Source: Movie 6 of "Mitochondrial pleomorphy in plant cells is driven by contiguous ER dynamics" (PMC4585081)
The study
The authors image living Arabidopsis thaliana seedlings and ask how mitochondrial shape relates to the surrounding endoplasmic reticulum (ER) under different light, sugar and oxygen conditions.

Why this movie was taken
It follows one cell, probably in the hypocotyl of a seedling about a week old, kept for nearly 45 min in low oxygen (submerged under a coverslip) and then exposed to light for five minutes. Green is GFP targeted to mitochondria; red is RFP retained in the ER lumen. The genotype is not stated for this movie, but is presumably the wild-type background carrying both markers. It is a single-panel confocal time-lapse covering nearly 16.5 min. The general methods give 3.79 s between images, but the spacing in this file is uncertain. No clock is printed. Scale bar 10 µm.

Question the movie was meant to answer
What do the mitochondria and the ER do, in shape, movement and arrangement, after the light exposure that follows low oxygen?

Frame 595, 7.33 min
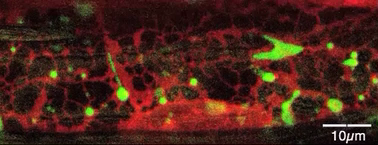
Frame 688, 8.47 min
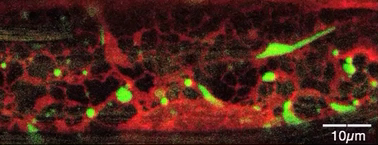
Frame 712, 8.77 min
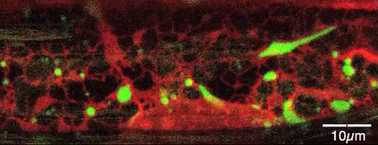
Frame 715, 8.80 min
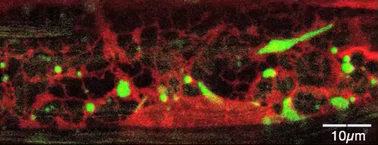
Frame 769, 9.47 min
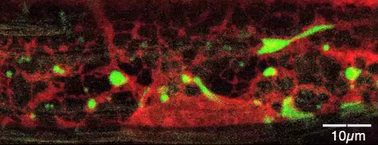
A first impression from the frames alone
One mitochondrion stays within about 3 µm all movie and keeps a bright ER cap on the side away from the gap. Neighbours stretch, fuse and travel, but this body keeps its place, roughly 2–3 µm wide, throughout. From about 6.6 min to the end, strong RFP hugs mainly the side away from the gap, even as its outline changes from dome to oval to lemon. A lasting one-sided ER patch on an immobile mitochondrion is what an ER tether might look like, and is more specific than general nearness to ER.

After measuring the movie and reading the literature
Mitochondrion with an uneven, partly persistent ER patch
In a plant cell recovering from low oxygen, one small mitochondrion (1 of 11 objects tracked) keeps a brighter patch of endoplasmic reticulum on one flank for about ten minutes, but a video colour fault exaggerates it, equally still neighbours lack so strong a patch, and some moving mitochondria carry theirs along just as well, so a special anchor is not shown.

No test available in this file can show a tether, and the indirect tests do not favour one that holds the mitochondrion still.

In cells recovering from low oxygen, mitochondria stretch, fuse and travel while the ER reforms. The first reader picked out a compact mitochondrion beside a dark gap that stayed put and wore a bright ER cap.

The mitochondrion was followed through 224 of 224 distinct images. It strays at most 3.9 µm over the movie and 1.9 µm after 6.6 min. Four of ten other tracked objects stay within about 3 µm, so holding its place is not unusual.

The cap is partly real. In every image after 6.6 min the right flank is redder than the gap-facing side. But colour in this file lies half a pixel away from brightness, in 20 of 20 test images of ER without mitochondria. This paints false bright right rims and dark upper-left rims. Correction lowers the asymmetry from 0.36 to 0.28; it is still the highest of eleven, the next being 0.24, but a larger assumed shift drops it below two others. Optical registration of the two channels could not be checked. The cap is one-sided until about 11.7 min; then the lower-left pole is often nearly as bright, as if the organelle sat in a strand.

Near 12.8 min it slides about 1.4 µm. Red falls from 193 to 112 at the old site, and an asymmetry in the direction fixed beforehand persists, weakened from 1.70 to 1.33 times the rim mean. The lower-left strand shifts similarly while plastids beneath barely move. That is 1 slide. In 32 slides of other objects, 4 kept a cap equally well and 28 did not, so mobile mitochondria sometimes do the same. Equally still neighbours have weak caps, and the target's movement hardly changed when the cap formed.

What is seen is an asymmetric ER patch that lasts and partly travels. What joins ER and mitochondrion, whether contact, shared strand or actin, is untested.

A ring-shaped mitochondrion in Movie 3 keeps a one-sided patch for 2.8 min: 1 of 3 other movies opened.

The paper shows mitochondria embedded in ER, one in an ER cup (Figs 5 and 3); Fig. 2 shows hypoxic shapes. I found no description of this case. Optical trapping already showed ER following 78% of pulled plant mitochondria, and TRB1–VAP27 contacts are linked to stationary mitochondria. What is left is one longer record of a known association, exaggerated by the file.

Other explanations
1. A specific ER tether that holds this mitochondrion in place: about 12%. For: the patch partly follows it in its slide. Against: equally still B, C and F have weak corrected dipoles, 0.10–0.13; its 15-image displacement hardly changes, 0.41 to 0.32 µm, across cap formation; it moves with the cap on; 4 of 32 slides of other objects keep a cap as well, meeting part of the reader's own refutation condition.
2. Passive crowding of cytoplasm between gap and plastids, no attachment: about 20%. For: the dark side is the gap; similar ER borders plastids; the cap weakens on moving. Against: red leaves the old site while plastids beneath do not move.
3. Colour or channel offset alone: about 8%. For: proven half-pixel shift in the right direction; a fixed offset would also travel with the organelle; optical registration untested. Against: at a 1 px diagonal correction R is still 166 against L 99; most objects share the file offset but not this asymmetry.
Drift (0.4 px at most) is too small; bleaching should not alter ratios within an image (inference).

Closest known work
Nearest: PMC7125145 (passages opened): in tobacco, ER followed 78 ± 5% of optically trapped mitochondria (n = 64), actin depolymerised. Same: ER travelling with a mitochondrion, tested directly. Differs: induced pulling, not spontaneous movement after hypoxia.
PMC4585081 (source, opened): mitochondria embedded in ER, an oval one in an ER cup; no time course of a one-sided patch.
PMC9513094 (passages opened): TRB1–VAP27-1 contacts; overexpression of either raises the share of stationary mitochondria (at least 6 s). Same idea of contact and stillness, with molecular evidence.
PMC7461843 (passages opened): split-GFP reporter, punctate ER–mitochondrion signals.
PMC13012880 (keyword passages opened): organelle motility; no ER-cap test found.
Left as new: only a roughly 10-min record of one asymmetric patch during recovery from hypoxia.

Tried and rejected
First rim-sector run returned blanks from a masking fault; repaired. Red–green noise cross-correlation peaks at zero, but shared compression noise makes it useless for registration. Common right/down dipole bias traced to the chroma shift. A check's new-site increase is selection-biased because the peak was chosen afterwards; replaced by the fixed-direction test with 32 control slides, which showed the target is not unique. Block tracking of 'ER above' failed with a 6 px jump at the search limit; the 'target+cap' block contains mitochondrial signal in red and is not independent. 'Position-holding predicts a cap' not supported.

